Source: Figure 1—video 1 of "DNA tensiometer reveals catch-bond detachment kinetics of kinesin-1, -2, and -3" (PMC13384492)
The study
The authors built a "DNA tensiometer" to study how single kinesin-1, -2 and -3 motors bind to and release from microtubules when force acts parallel to the microtubule. A double-stranded DNA of about 1 µm (3009 bp) is fixed to the microtubule at one end by biotin-neutravidin and to the motor at the other, so it acts as a spring. This is a purified-protein assay with no cells.

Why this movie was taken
It is the example recording for kinesin-3 (rat KIF1A head and neck linker fused to a Drosophila kinesin-1 coiled coil, EGFP and SNAP tag), with 2 mM ATP, on immobilised bovine-brain microtubules. Single grey panel, TIRF microscopy; the fluorescence reports a quantum dot bound to the motor's GFP, so it marks motor position. The microtubule and its direction are not labelled in the frames. Raw data were typically taken at 25 frames per second; playback is 2x speed. Printed clock 0 to 28 s. Scale bar 1 µm.

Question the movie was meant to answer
How does the position of the tethered motor change over time?

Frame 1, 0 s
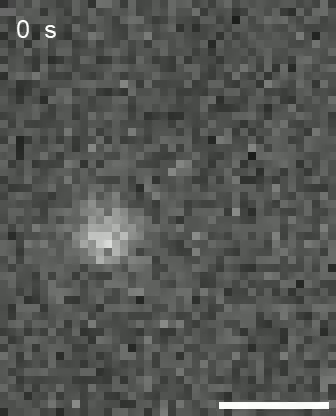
A single KIF1A dimer is held to its microtubule by two links: its own heads, when they bind, and a DNA leash of about 1 µm anchored to the lattice. From other work, kinesin-3 heads hydrolyse ATP alternately and walk in 8 nm steps toward the plus end. A positively charged loop, the K-loop, strengthens the heads' grip on the microtubule [PMC9871336]. Whether it also speeds rebinding after release under load is disputed: one optical-trap study says it does [PMC7844421], another finds fast rebinding largely without it [PMC9926277]. As the motor walks away from the anchor, slack DNA should resist little until it is nearly straight, then stiffen steeply and load the motor backward, almost parallel to the track. If the heads let go, the DNA should recoil but keep the motor near the lattice, so the same molecule can try again. The experiment therefore asks how far it pulls, how long it holds and how soon it rebinds.

At this moment one quantum dot lies within the TIRF field, so a motor is close to the surface. Its light is dim and spread over about 0.5 µm, which would fit a motor jiggling on a slack tether during the exposure, but noise and ordinary optical blur could contribute. One frame cannot show whether the heads are bound, where the anchor lies or which way the plus end points.

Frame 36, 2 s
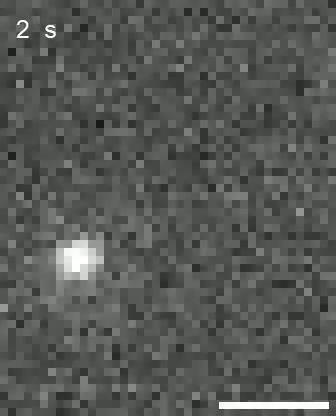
The motor alternates between fluctuating on its slack tether and holding the microtubule, and by 2 s it has begun a run. Its quantum dot tightens for about a quarter of a second within the first second, spreads and dims again around 1 s, then becomes compact and bright. Head binding would explain this, because it pins the dot near the surface and stops it wandering during each exposure. The contrast makes ordinary optical blur an unlikely explanation for the broad initial signal, which now fits an unbound, tethered motor better.

From its new grip, slightly behind the centre of the earlier cloud, the motor advances about 0.55 µm along one line in three increments of roughly 0.15 to 0.2 µm, compact in every exposure. It covers this in about 0.4 s, near 1.3 µm/s, which fits stepping against little DNA resistance. Release, diffusion and rebinding would have to land the motor farther along the same line each time, so walking is the better explanation.

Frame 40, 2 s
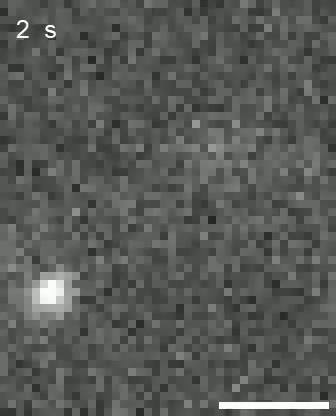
The KIF1A dimer is walking processively along its microtubule. Its quantum dot advances about 0.4 µm farther along the same straight diagonal in two similar increments of about 0.2 µm, staying compact and bright. An unbound motor on its leash should blur and wander back and forth, so this steady one-way movement further weakens release, diffusion and rebinding. At 8 nm per step, the distance amounts to roughly 50 ATP-driven steps, too small to resolve individually here. The path marks the microtubule axis, with the plus end probably ahead.

The two advances take about 0.3 s, close to 1.4 µm/s, with no slowing even though the motor is now about 0.8 µm from the centre of the cloud it left. That fits DNA, which offers little resistance until it is almost straight. Because the anchor is unmarked, the exact extension is unknown. As the DNA nears full length, backward load should rise steeply and slow the motor, stall it or pull it off.

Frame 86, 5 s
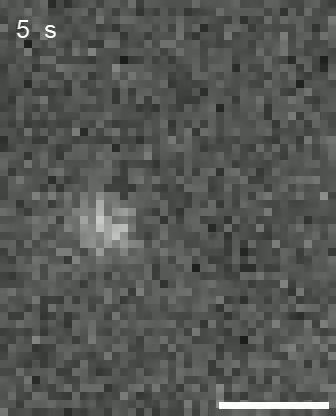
The KIF1A dimer has stalled against its DNA spring, held there under load for about 2.5 s and then let go. After 2 s the motor advances only about 0.1 µm further in the same direction, then stays in place through the 3 and 4 s readings, compact and bright. The one exception comes in the 3 s reading, when the dot appears about 0.1 µm back toward the start for a single exposure and then returns. Its heads are probably engaged throughout, with the stretched DNA balancing their pull. The brief setback would fit a slip and quick regrip; smaller ones could hide within the plateau.

At 5 s the dot dims at the stall site, then appears about 0.9 µm back along its path, dim and spread over roughly 0.5 µm, as expected when the heads release and slack DNA lets the dimer fluctuate. The return fits within about 0.14 s, over 6 µm/s and far too fast for backward stepping. A return of nearly one DNA length implies that the tether was almost straight during the stall and that its anchor lies near this cloud. It also strengthens the walking interpretation and argues against sticking to the glass.

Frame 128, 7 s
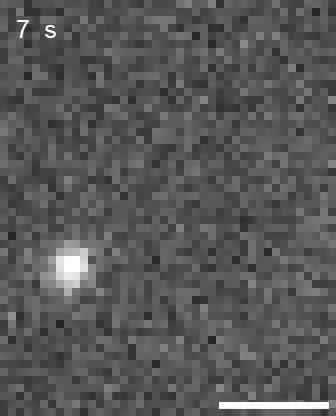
The KIF1A dimer makes repeated attempts, gripping, setting off, letting go and regripping within about two seconds. Around 5 s its dot stays dim and diffuse, as expected for free heads on slack DNA. At 6 s it becomes compact slightly behind the presumed anchor, then walks about 0.7 µm outward in four even advances, near 1.3 µm/s. In the last of these exposures the dot dims and a faint haze appears about 0.7 µm back, and in the next only the diffuse cloud remains. The heads therefore let go during that exposure, so DNA recoil is faster than the camera can follow.

This release came roughly 0.35 µm short of the first stall, where slack DNA should pull with only about 0.1 pN, so load probably did not force it. The dimer is diffuse again early in the 7 s reading, then regains a fairly compact position behind the anchor and stays there for two exposures without advancing. It next appears about 0.45 µm farther out in a single exposure, near 3 µm/s and too fast for walking, with the dot still dimmed; the heads probably let go and regripped ahead of the anchor. A final advance of about 0.2 µm fits renewed walking. Tethering would favour such quick rebinding.

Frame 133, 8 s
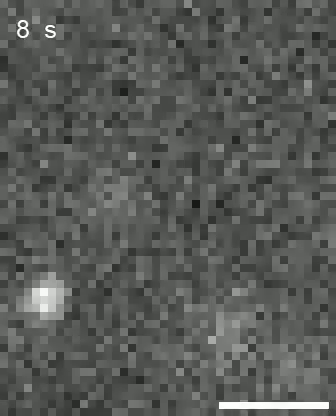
The KIF1A dimer is still walking, and this second long run has probably brought it close to full DNA extension. Its dot stays compact while advancing about 0.2 µm and then another 0.15 µm along the same diagonal. The smaller second advance could reflect rising DNA load, although ordinary variation in stepping would also fit. The motor is now roughly 0.85 µm from the centre of the clouds that mark the presumed anchor, close to its first stall, and the DNA should pull strongly backward.

In the last exposure the dot dims, and a faint haze appears near the presumed anchor. The heads may have let go partway through this exposure, sharing the light between the end of the run and the recoiled position. However, similar hazes lie well off the track and beyond the tether's reach, probably from free quantum dots, so release is only a possibility. A compact dot holding this position would instead indicate another stall.

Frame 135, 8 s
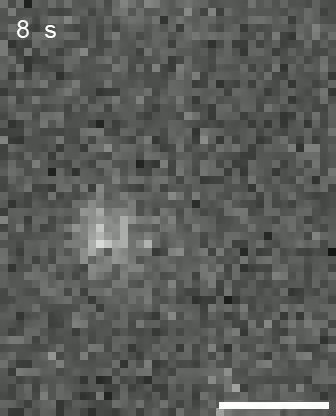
The KIF1A dimer has let go of the microtubule, and its DNA leash has pulled it back toward the anchor. Nothing remains at the far end of the run, where its dot was compact and bright. Instead, a dim, grainy cloud, roughly 0.5 to 0.8 µm across, lies about 0.8 µm back along the diagonal, as expected for unbound heads and a dimer wandering on slack DNA. The cloud sits slightly short of the presumed anchor, which fits fluctuation within the leash's reach and shows how loosely the anchor is placed.

Release is now well supported, and the dimming and haze in the previous exposure suggest it began then. The motor was seen at this limit in only one exposure, so any stall there lasted less than about 0.3 s, whereas the first hold lasted about 2.5 s. Detachment under load is probably a chance event, with hold times varying widely from run to run. The intact tether leaves the motor free to rebind.

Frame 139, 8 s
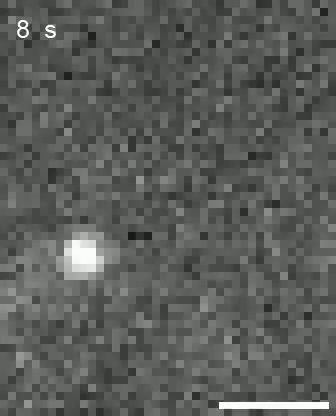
The KIF1A dimer has probably rebound the microtubule, ending a detached period of less than a second. Its heads still appear free at first, because the dot stays a dim, grainy cloud whose centre moves only slightly, as expected for a dimer wandering on slack DNA. Its light then condenses into one compact, bright spot about 0.25 µm from the earlier cloud, within the leash's reach. Engaged heads would hold the dot close to the surface and stop its wandering.

The motor did not need to be replaced from solution: the leash probably kept its heads near many binding sites, and the K-loop may have helped them catch the tubulin tails. The new grip lies well short of the last run's far end, so the DNA is probably slack and loads it little. One compact position cannot separate a weak hold or brief sticking from the start of stepping; another advance along the same diagonal would support a third long run.

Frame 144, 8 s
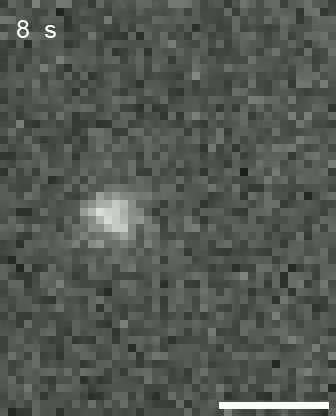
The KIF1A dimer has probably lost its new grip after only a brief hold, and its leash has let it swing back. The dot first stays compact and shifts about 0.15 µm along the diagonal, with size and direction that would fit a short burst of stepping. It then appears about 0.6 µm away in roughly the opposite direction, dimmer and broader. That reversal is about four times the preceding shift, too abrupt for walking and more like heads letting go. A faint haze toward the later position, already present beside the compact dot, hints that release began during that exposure, though background noise is similar.

The dot is still brighter and tighter than the earlier clouds, so the heads may be partly or newly engaged. From DNA's known stiffness, a slack 1 µm leash typically spans only about 0.3 µm, so this short excursion probably ended under little load. Quick rebinding therefore need not produce a long run.

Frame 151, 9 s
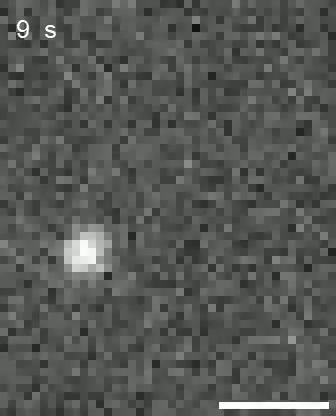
The KIF1A dimer has regained a firm grip after its brief slip and has probably begun another run. Its dot starts dim and broad, then becomes compact and bright about 0.15 µm away, as expected when engaged heads stop it wandering. It next stays in place for another exposure, so this contact starts as a hold rather than steady stepping. The following shift of about 0.25 µm occurs between two exposures 0.14 s apart, near 1.8 µm/s, which is quick but still plausible for walking against little DNA resistance.

The net move of about 0.4 µm runs along a diagonal, probably the outward one. Release and regripping farther along could produce the same jump, because a slack leash reaches that far, but the dot stays tight in every position after it condenses. The initial pause is unlikely to be a load-induced stall, since the leash had just recoiled; a weakly bound state, perhaps held by the K-loop, is one possibility.

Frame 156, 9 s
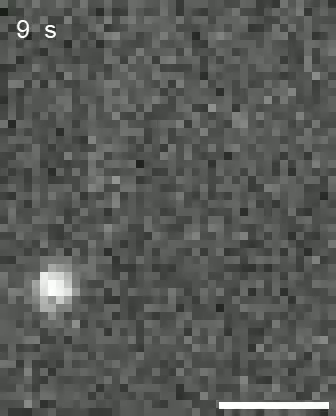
The KIF1A dimer is walking steadily outward, so the third long run suspected earlier is now well supported. Its dot advances about 0.4 µm along the same diagonal in two nearly equal increments of about 0.2 µm, compact and bright at each position. Release and regripping would have to land the motor repeatedly farther along one line, so processive stepping is the better explanation. At 8 nm per step this is about 50 steps, and the motor has now moved roughly 0.65 µm since leaving its initial hold.

The even increments give no sign that DNA load is slowing the motor. That fits the steep stiffening expected of DNA, with little resistance until the leash is nearly straight. The brief hold before this run evidently did not disable the heads, so a transient weakly bound state remains plausible. A shortening advance would be the first sign of strong backward load.

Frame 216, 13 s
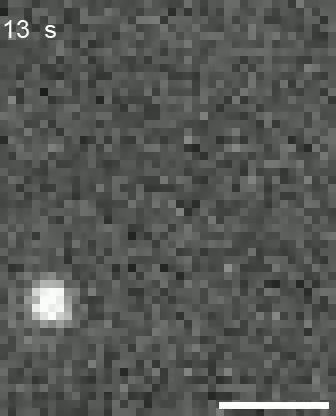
The KIF1A dimer has reached the limit of its third long run and now holds a stall against the DNA spring. Its dot advances only about 0.15 µm farther outward, then stays put, compact and bright, from late in the 9 s reading through 13 s. This is the loss of forward progress expected when backward load rises steeply. The motor has travelled about 0.8 µm from its initial hold and sits within about 0.05 µm of where its first two long runs ended, plausibly enough to straighten the leash, although the anchor remains unmarked.

At roughly 3.5 s, this hold outlasts the first (about 2.5 s) and the second (under 0.3 s), supporting variable, chance detachment under load. The heads may still hydrolyse ATP while occasional forward steps are cancelled by small backward slips. Unlike the first stall, no setback larger than a few hundredths of a micrometre shows here, but smaller or briefer slips could escape notice. An inactive, tightly bound state could also hold the motor, and so could a fixed roadblock near this site; recoil followed by another run would argue against lasting inactivation.

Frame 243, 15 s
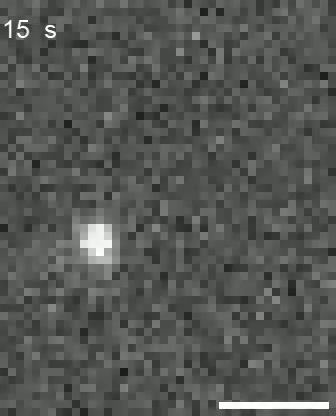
The KIF1A dimer has ended its longest hold yet, let go, been drawn back by its stretched DNA and regripped the microtubule. Its dot stays compact and bright in place through the 14 s reading, extending the hold to roughly 5 s. In the next exposure, 0.14 s later, it appears about 0.7 µm back along the diagonal. That is about 5 µm/s or more in reverse, too fast for backward stepping, so the heads must have released or slipped.

Unlike the earlier diffuse clouds after long runs, the dot is already tight and bright, which fits engaged heads. Any free phase was therefore shorter than an exposure interval, as expected if the leash keeps the heads near binding sites. The motor grips about 0.15 µm ahead of the presumed anchor, so it may have caught the lattice partway through the recoil or rebound within the slack leash's reach; there was little time to rebind at the anchor and step out. From optical-trap work, KIF1A under load often re-engages within 2 ms of a slip [PMC9926277], which would be invisible here. The recoil shows that DNA was stretched during the hold and argues against permanent sticking; a fresh advance would show the heads are still active.

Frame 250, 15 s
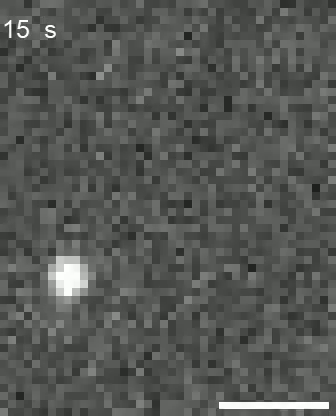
The KIF1A dimer has resumed walking outward, starting a fourth long run within the same clock second as its recoil. Its dot advances about 0.4 µm along the diagonal and stays compact and bright at every position. This is the fresh advance expected of active heads, so it confirms the regrip and makes lasting inactivation during the long hold unlikely. The movement is too orderly for free fluctuation on the leash, and at 8 nm per step it amounts to roughly 50 steps.

The advances shrink, from about 0.2 to 0.15 and then 0.1 µm. Rising DNA load could cause this, but each difference is only about a pixel, and the motor is still about 0.3 µm short of its last hold, where the leash should resist less. Normal variation in stepping or a brief pause would also fit. Renewed even advances would argue against load; a stop near the earlier limit would support it.

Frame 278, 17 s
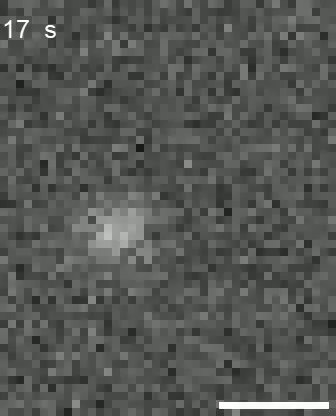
The KIF1A dimer stops advancing, holds for about 1.7 s, then lets go and recoils on its DNA leash. Its dot stays compact and bright in one place from the 15 s reading to the start of the 17 s reading, so the fourth run ended where it slowed. In the next exposure, 0.14 s later, a dim cloud roughly 0.5 µm across lies about 0.6 µm back along the diagonal, as expected for free heads on slack DNA. The return is too fast for backward stepping.

What stopped the motor is less clear. This position is about 0.3 µm short of the place where three earlier runs on the same leash ended, so the DNA cannot have been nearly straight. Stretched to about 0.6 µm, it should pull with only 0.1 to 0.2 pN, too little to stall a kinesin; KIF1A stalls near 3 pN or more in optical traps [PMC7844421]. A roadblock or a paused, tightly or weakly bound state could explain the hold. Any roadblock was not permanent, since earlier runs passed this spot without stopping.

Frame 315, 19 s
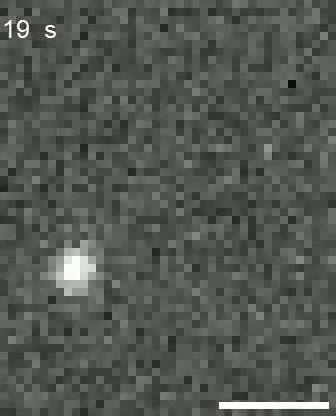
The KIF1A dimer spends most of about two seconds detached, interrupted by one short contact, then regrips and starts another run. Through the rest of the 17 s reading its dot stays a dim, grainy cloud that shifts without net progress, as expected for free heads on slack DNA. At about 18 s the dot becomes compact and bright for one exposure, about 0.15 µm ahead of the presumed anchor. In the next exposure it is about 0.13 µm farther out but small and faint, and then the cloud returns. The heads probably held and stepped for about 0.3 s and let go partway through the second exposure, although quantum-dot blinking could also dim the light.

Late in the 18 s reading the dot is compact again. It advances about 0.2 µm, pauses for one exposure, then moves about 0.2 µm farther by 19 s, averaging near 0.9 µm/s and consistent with walking. The short contact lies on this same line, so it too was on the microtubule. The two detached spells last about 1 s and 0.6 s: a leash that keeps the heads near the lattice does not guarantee instant or lasting capture. Because the dot is compact in every exposure of the new run, repeated release and regripping is unlikely.

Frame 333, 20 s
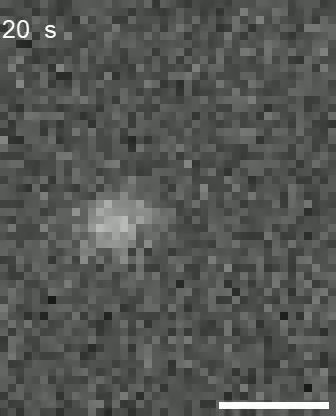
The KIF1A dimer ends one run and completes another in about a second, and each ends in release without a visible stall. Its dot first advances about 0.2 µm farther, supporting walking over regripping in the earlier run. The light then becomes a faint streak about 1 µm long, lying along the microtubule axis and reaching from just beyond the last grip back to the presumed anchor. Release and recoil within one exposure could explain this, although weakly bound diffusion along the lattice through the K-loop is possible.

After one dim exposure near the anchor the dot is compact again, about 0.3 s after the streak and about 0.45 µm back from its last compact position. The motor then advances about 0.3, 0.2 and 0.1 µm, averaging near 1.3 µm/s, dimming in the last exposure before a cloud appears about 0.85 µm back, as expected for free heads on slack DNA. The shrinking advances and an end about 0.75 µm from the anchor suggest the leash was beginning to tighten, but at that length it should pull with only about 0.4 pN, so chance detachment would also fit.

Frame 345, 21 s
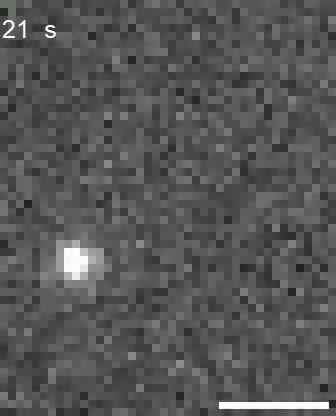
The KIF1A dimer has regripped the microtubule near the presumed anchor and is walking outward again. Its dot is first a dim cloud whose centre hardly moves, as expected for free heads on slack DNA. It then tightens and brightens almost in place, so the heads were caught within about 0.3 s, sooner than in the spell of roughly a second at 17 s.

From there the motor advances about 0.45 µm along the same diagonal in three similar increments of roughly 0.15 µm, compact throughout. At about 1 µm/s, this fits some 55 steps of 8 nm. The even progress makes repeated release and regripping unlikely, and shows that the preceding detachment left the heads active.

The motor is now about 0.5 µm from the cloud's centre. If the anchor lies there, DNA extended to half its length should pull with only about 0.1 pN, consistent with the absence of slowing.

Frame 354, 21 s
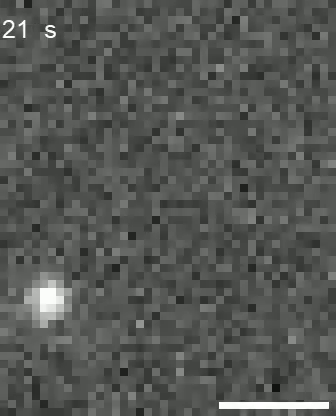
The KIF1A dimer is still walking outward, and this run has probably used up most of the slack in its DNA. Its dot stays compact and bright while moving about 0.4 µm farther along the same diagonal in less than a second, without the dimming or reversal expected if the heads let go. Together with the earlier advance, that makes roughly 0.9 µm of directed travel since regripping, or about 110 steps of 8 nm.

If the anchor lies near the last cloud's centre, the DNA is now about nine-tenths extended and should pull back with roughly 2 pN, some 20 times more than at half extension. The motor nevertheless shows no clear stall. It may be stepping against this load, but near full length an anchor error of just 0.1 µm changes the force severalfold, so the DNA could still be fairly slack. The first shift is within a pixel, too small to count as a pause.

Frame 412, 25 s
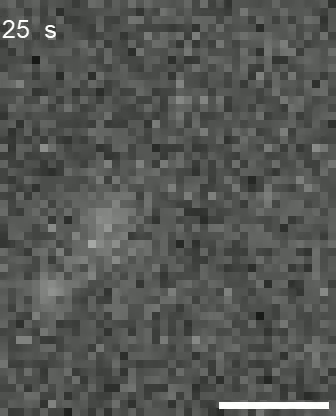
The KIF1A dimer has stalled against its DNA spring for about 3.4 s, and has now let go. Its position at 21 s was already the limit of this run: the dot stays close to that place, compact and bright, from 22 s into the 25 s reading. It is the same limit as in the earlier long runs.

The exception comes near 23 s, when the dot is about 0.17 µm back toward the anchor for one exposure, still tight, then regains the plateau within about 0.3 s. The heads probably slipped, regripped before full recoil and walked out again, about 20 steps. A similar but smaller setback of about 0.1 µm interrupted the first stall. A plateau can therefore hide partial detachment and restart.

The last exposure, in the 25 s reading, holds both a faint compact spot at the stall site and a broad dim cloud about 0.8 µm back. The heads probably let go within that exposure, and the wandering dimer made the cloud. The recoil fits a well-stretched leash, but the cloud locates the anchor too poorly to give the stall force.

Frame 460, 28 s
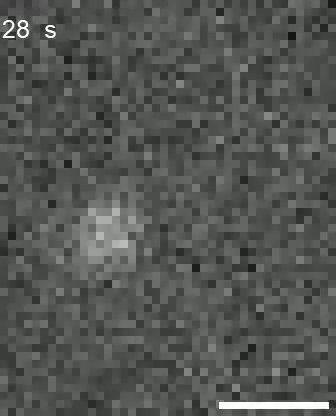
The KIF1A dimer makes two more runs after its stall, each released well short of the limit, and the recording ends with it detached but still leashed. The heads regrip near the presumed anchor within about half a second and walk about 0.5 µm outward, near 1.2 µm/s. In the 26 s reading the still-compact dot then drops about 0.25 µm back, advances about 0.15 µm again, and in the next exposure is shared between a faint spot on the track and a cloud at the anchor. The heads probably slipped, regripped and then let go, roughly 0.3 µm short of the last stall site, where slack DNA should pull with only 0.1 to 0.2 pN.

After about a second of mostly diffuse light, a second grip near 27.7 s starts behind the anchor and carries the motor about 0.6 µm outward at about 1.5 µm/s. Again one exposure shows both the end of the run and a cloud, and the heads are free at the end. Both releases needed little load.

Single clouds wander over about 0.3 µm, but their average position agrees with that of the first seconds to within about 0.05 µm, which strengthens the idea of one fixed anchor. Over the movie, the tethered motor's position follows an irregular sawtooth: outward walking, sometimes a stall of seconds, abrupt recoil and usually rebinding within a second. Detachment rarely ends the attempt, because the leash keeps the heads near the lattice.

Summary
Each KIF1A dimer is held by its heads and by a DNA leash anchored to the microtubule. Bound heads walk outward and straighten the DNA until its steep stiffening opposes them. When the heads let go, the leash recoils but keeps them near the lattice.

At 0 s the dimer was probably free, giving a dim, broad dot. It walked out around 2 s, held to about 5 s and was back near the presumed anchor within the same second. A short run at 6 s and a second long run followed, the latter released at 8 s after less than 0.3 s at its limit. After a brief regrip it walked out at 9 s and held for about 5 s, to the end of the 14 s reading. It regripped at once, ran again at 15 s, held for 1.7 s well short of the limit and released at 17 s. About two mostly detached seconds, broken by one 0.3 s contact, preceded two runs at 19 to 20 s. The last long run held from late in the 21 s reading into the 25 s reading, with a small slip near 23 s. Two further runs of about 0.5 and 0.6 µm, at 26 and 27 to 28 s, ended early, and at the end the dimer was free but still leashed.

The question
The motor's position follows an irregular sawtooth: outward travel at roughly 1 to 1.5 µm/s, sometimes a plateau of seconds, return within about 0.14 s, then rebinding and another run. The movie answers the question clearly for this one motor. The 2, 9 and 21 s readings show walking. The plateaus near 2.5 to 5, 10 to 15 and 22 to 25 s lie within about 0.06 µm of each other, 0.85 to 0.9 µm from the centre of the clouds, as a nearly straight 1 µm leash predicts. The 5, 8, 17 and 25 s readings show returns to a cloud; the return at 15 s ended in an immediate regrip. Clouds average to the same place, within about 0.05 µm, early and late in the movie, which supports one fixed anchor.

It answers only partly why the motor stops or releases. The anchor, plus end and force are unmarked, so load-induced stalling is an inference, and one molecule cannot give reliable bound or detached times.

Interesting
First, near 23 s the motor moved back about 0.17 µm and recovered in about 0.3 s; a smaller setback of about 0.1 µm interrupted the first stall, and one of about 0.25 µm came at 26 s on a slack leash. The heads may slip and regrip, so a plateau may not be one continuous strong hold. I am fairly sure of the setbacks and unsure of their cause. The K-loop's part in fast re-engagement is disputed [PMC7844421, PMC9926277]. Faster tracking with K-loop mutants or tail-cleaved microtubules would test it.

Second, at least as many runs ended short of the limit as reached it, for example at 6, 20, 26 and 28 s, where the DNA should pull with only about 0.1 to 0.4 pN. Three of the four visits to the limit lasted 2.5 to 5 s, longer than most of these short runs. Load therefore does not obviously shorten attachment here, but I have low confidence, because so few events cannot show a trend. Marking the anchor and mapping many endpoints and hold times would separate random endings, fixed obstacles and a true effect of load.

Third, detached spells ranged from under 0.14 s to about 1 s. The roughly two-second gap at 17 to 19 s was really two spells of about 1 and 0.6 s. An ordinary random search could explain this, and nothing here requires two detached states. Many detached times, measured at several salt concentrations, would show whether one exponential fits.

